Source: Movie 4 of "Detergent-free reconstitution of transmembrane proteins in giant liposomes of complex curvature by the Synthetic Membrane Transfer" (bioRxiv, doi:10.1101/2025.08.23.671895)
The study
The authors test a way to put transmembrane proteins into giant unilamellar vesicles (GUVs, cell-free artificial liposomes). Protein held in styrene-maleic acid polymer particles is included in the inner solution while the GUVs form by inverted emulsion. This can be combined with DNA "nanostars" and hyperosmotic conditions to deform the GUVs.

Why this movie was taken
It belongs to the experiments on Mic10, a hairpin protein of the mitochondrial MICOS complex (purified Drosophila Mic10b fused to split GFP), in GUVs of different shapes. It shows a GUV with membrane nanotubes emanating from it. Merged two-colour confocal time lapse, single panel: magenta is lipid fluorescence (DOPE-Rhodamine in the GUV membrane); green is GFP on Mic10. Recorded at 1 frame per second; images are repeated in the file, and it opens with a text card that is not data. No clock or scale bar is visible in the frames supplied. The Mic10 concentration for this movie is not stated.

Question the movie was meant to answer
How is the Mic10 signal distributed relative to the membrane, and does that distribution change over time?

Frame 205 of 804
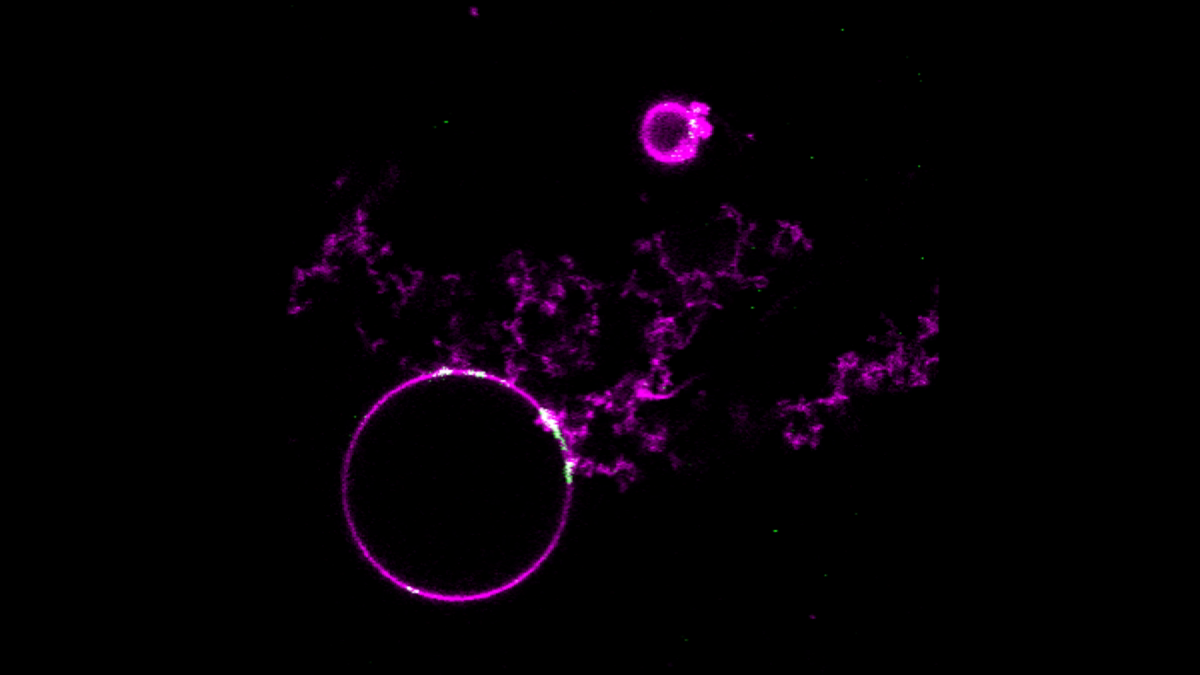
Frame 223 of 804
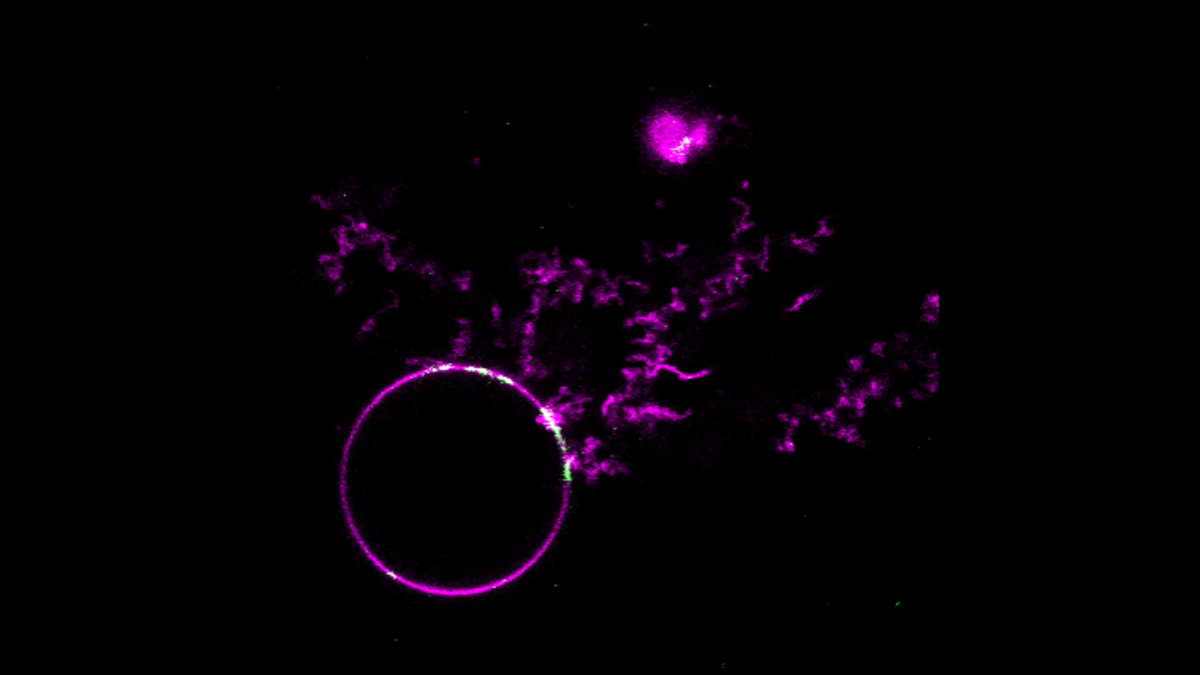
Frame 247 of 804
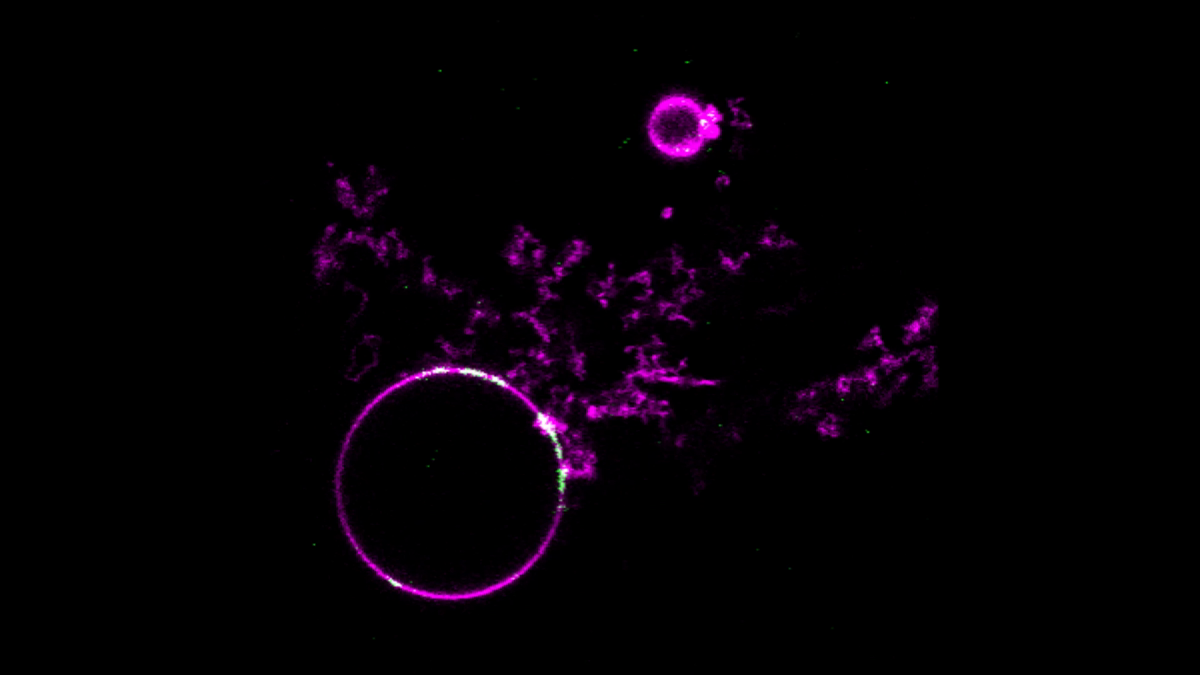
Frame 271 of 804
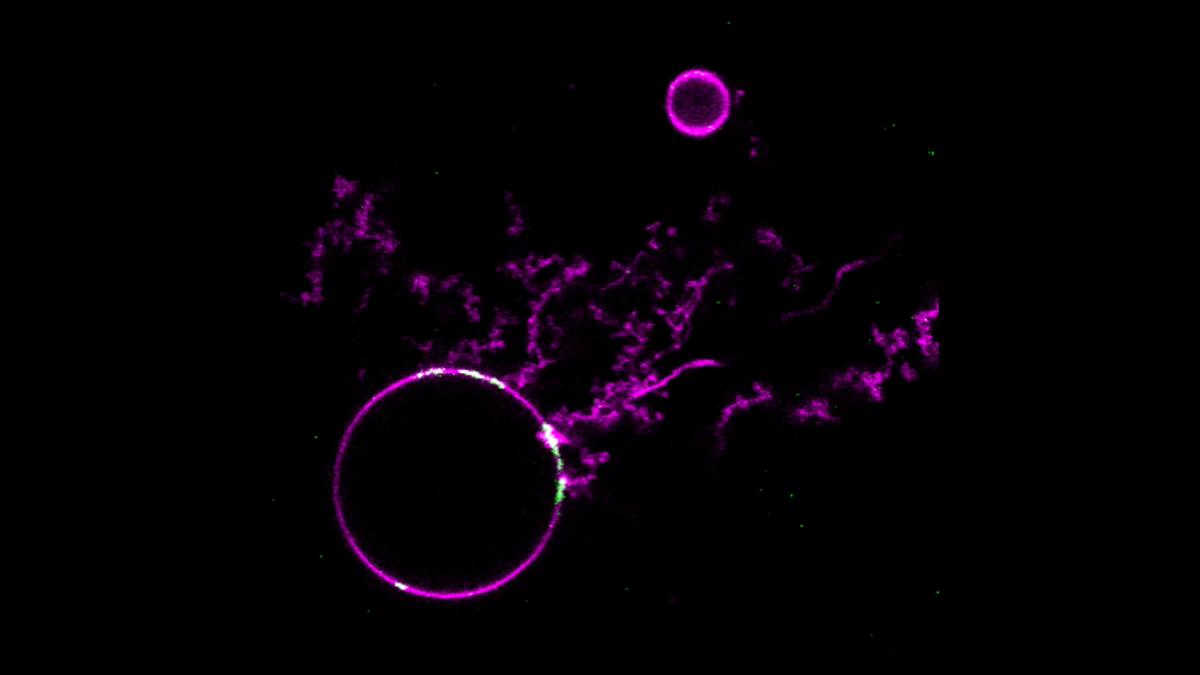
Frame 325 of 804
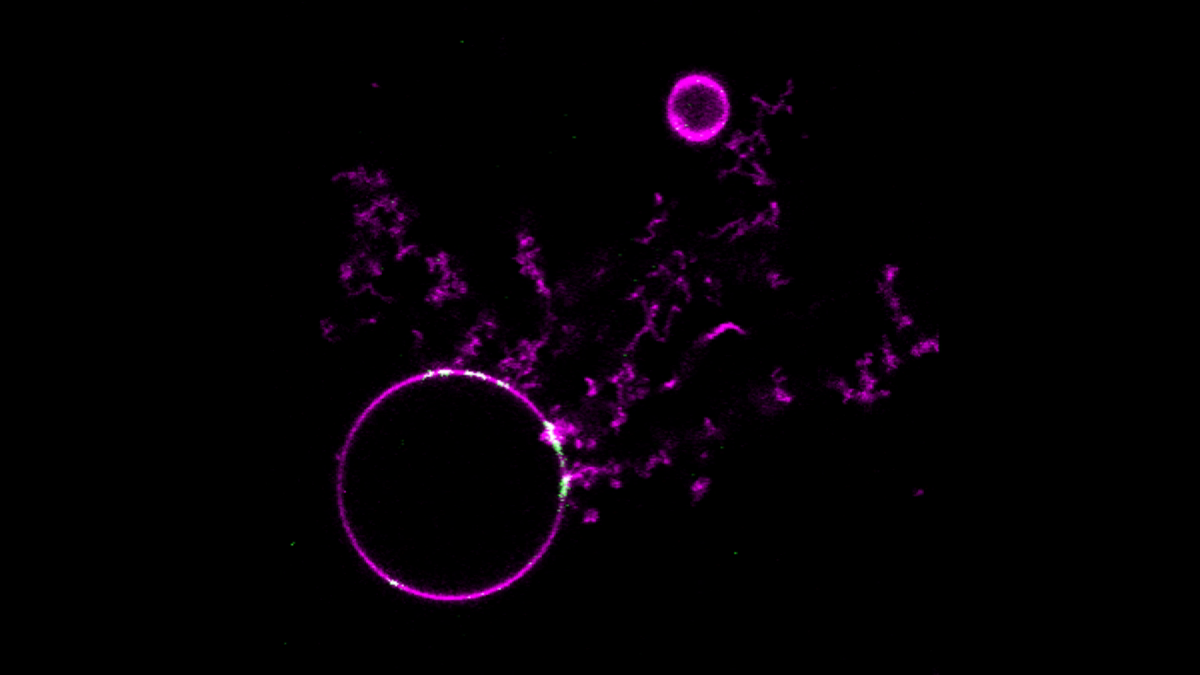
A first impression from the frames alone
Mic10 clusters keep their positions at necks while the tubes leaving those necks refold constantly and stay almost free of clusters. Both clusters are present from the first image to the last, about 99 s, although the attached tubes loop, straighten and leave focus many times. Cluster-level GFP never visibly runs out along a tube, even when a continuous lipid path lies in the plane (about 639-643). This fits either a barrier at the neck for large assemblies or a preference for the neck geometry. It is unusual for a minimal system: one MICOS subunit, without partners, shows a junction-like position. The movie does not show whether the molecules are locked in place or exchanging.

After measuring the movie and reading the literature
Two Mic10 patches stay beside tube roots
On one artificial vesicle, two large patches of the mitochondrial protein Mic10 stay beside the roots of membrane tubes for about 100 seconds and do not visibly enter the in-focus tubes, but they drift along the wall together and are wide patches around or beside the roots, so the movie does not show a protein locked in the neck itself.

Mic10 helps shape the narrow junctions at which mitochondrial cristae join the inner membrane. The question is whether Mic10 alone, on an artificial vesicle, holds a junction-like position while the attached tubes move.

The limits come first. This is one vesicle with two tracked patches in one optical plane. Without volume imaging, bleaching, tubes of known radius or a free patch of equal size, the file cannot tell a preference for neck shape from a barrier, a tether or plain size.

The basic picture holds. Repeated frames removed, 100 images remain, and both patches were tracked in all 100. No green spot of 8 pixels or more lay on the in-focus tubes in any image, although smaller specks did. A real cluster pasted onto tubes was found in 239 of 300 trials, 219 at half brightness, but only 2 at 0.3 times, so dim clusters would be missed. The second vesicle was left out of this test, and its attached membrane tuft does carry bright green.

"Keep their positions" needs correction. Both patches slide about 17 degrees along the wall. They follow their tube roots and each other: five-second steps correlate at 0.90 to 0.96, against a null of at most 0.26, while their separation varies by 0.8 degrees. The patches at the top, also near tubes, shift more. They follow the pair hardly at all over five seconds but weakly over ten (0.35), so slow vesicle rotation may contribute. One free cluster moves about twice as far, but it is smaller.

"At necks" is also loose. The lower patch is centred 9 pixels along the wall from its root, twice the wall's apparent thickness; the colours register within 0.5 pixel. The upper patch overlaps its root and a lipid-rich clump. On average, green does follow tube lipid around the wall, so some link to tube roots is supported.

Clusters sit at necks in both dumbbell movies. Neither other tube movie shows empty tubes: clusters move along one, and another is covered. Necks are thus no general barrier.

The paper already reports neck clusters in this movie and clusters along tubes. ESCRT-III inside vesicles is known at necks but not in tubes, and fly Mic10 is known to form filament bundles. I favour large wall patches tethered near tube roots, with curvature preference a likely but untested contributor. What remains new is small: one pair of patches that drift together, with an unknown cause.

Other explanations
1) Neck-geometry trap (the authors' curvature sensing), about 0.25. For: green enriched near tube roots, necks in Figure 5E,F and Movies 2-3; maltoporin not enriched at dumbbell necks (Supplementary Figure 10, caption only). Against: B offset, patches wider than the visible root, shifting top patches. An out-of-plane neck under B is not excluded.
2) Barrier to large assemblies, about 0.1. For: no bright clusters on the tubes here. Against as a general rule: Movie 5, Supplementary Figure 9B, tuft of the second vesicle. A barrier only for patches as large as A and B is untested.
3) Whole-vesicle rotation carrying A and B. Against: step correlation with top group 0.06-0.16 at 3-5 s and with the free cluster -0.24. For: 0.34-0.35 at 10 s and 0.45 in position. Not excluded as a slow part; it would weaken the shared-patch reading.
4) Size alone slows A and B. Not excluded; does not by itself explain co-motion with tube roots.
5) Artefact. Repeats removed, circle refitted per image, registration error 0.5 px, green loss 13-20%. Saturation, display clipping and motion smear limit what can be said about dim Mic10.

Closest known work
Nearest: the source preprint (opened) reports stable neck clusters in this same movie. Left as new: drift with the roots, co-motion of 2 patches, and B's offset, in 1 vesicle.
PMC7260177 (opened, passages): ESCRT-III inside GUVs with pulled tubes; CHMP4B and CHMP2B enriched at the neck in 66% of cases (N = 12) and no protein inside tubes. Same: neck yes, tube no. Differs: soluble peripheral proteins, pulled tubes.
PMC10803214 (opened, passages): Drosophila MIC10b forms clusters at moderate and filament bundles at high expression, and was tested for filaments after purification; no GUV necks in the passages read.
PMC4632190 (opened, passages): transmembrane TlpA enriched at vesicle-to-membrane interfaces in bacterial L-forms; cells, not GUVs.
PMC4634128 (opened, passages): IRSp53 I-BAR inside GUVs enters tubes and phase separates along them; different location.
PMC9878720 (not opened, abstract only): Synthetic Membrane Shaper; Mic10 not mentioned there.

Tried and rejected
Neck barrier as a general rule: rejected on Movie 5. Colour misregistration for the B offset: rejected (0.5 px against 9 px). Fixed position on the wall: rejected (17-18 deg drift). Whole-vesicle rotation: not favoured, not excluded. Dilute sorting on tubes: not measurable. Single-peak tracking of the top patches failed (two trackers merged), so only centroid and registration are used. Movie 5 was kymographed on one hand-placed line; Movies 1-3 and 6 judged by eye.

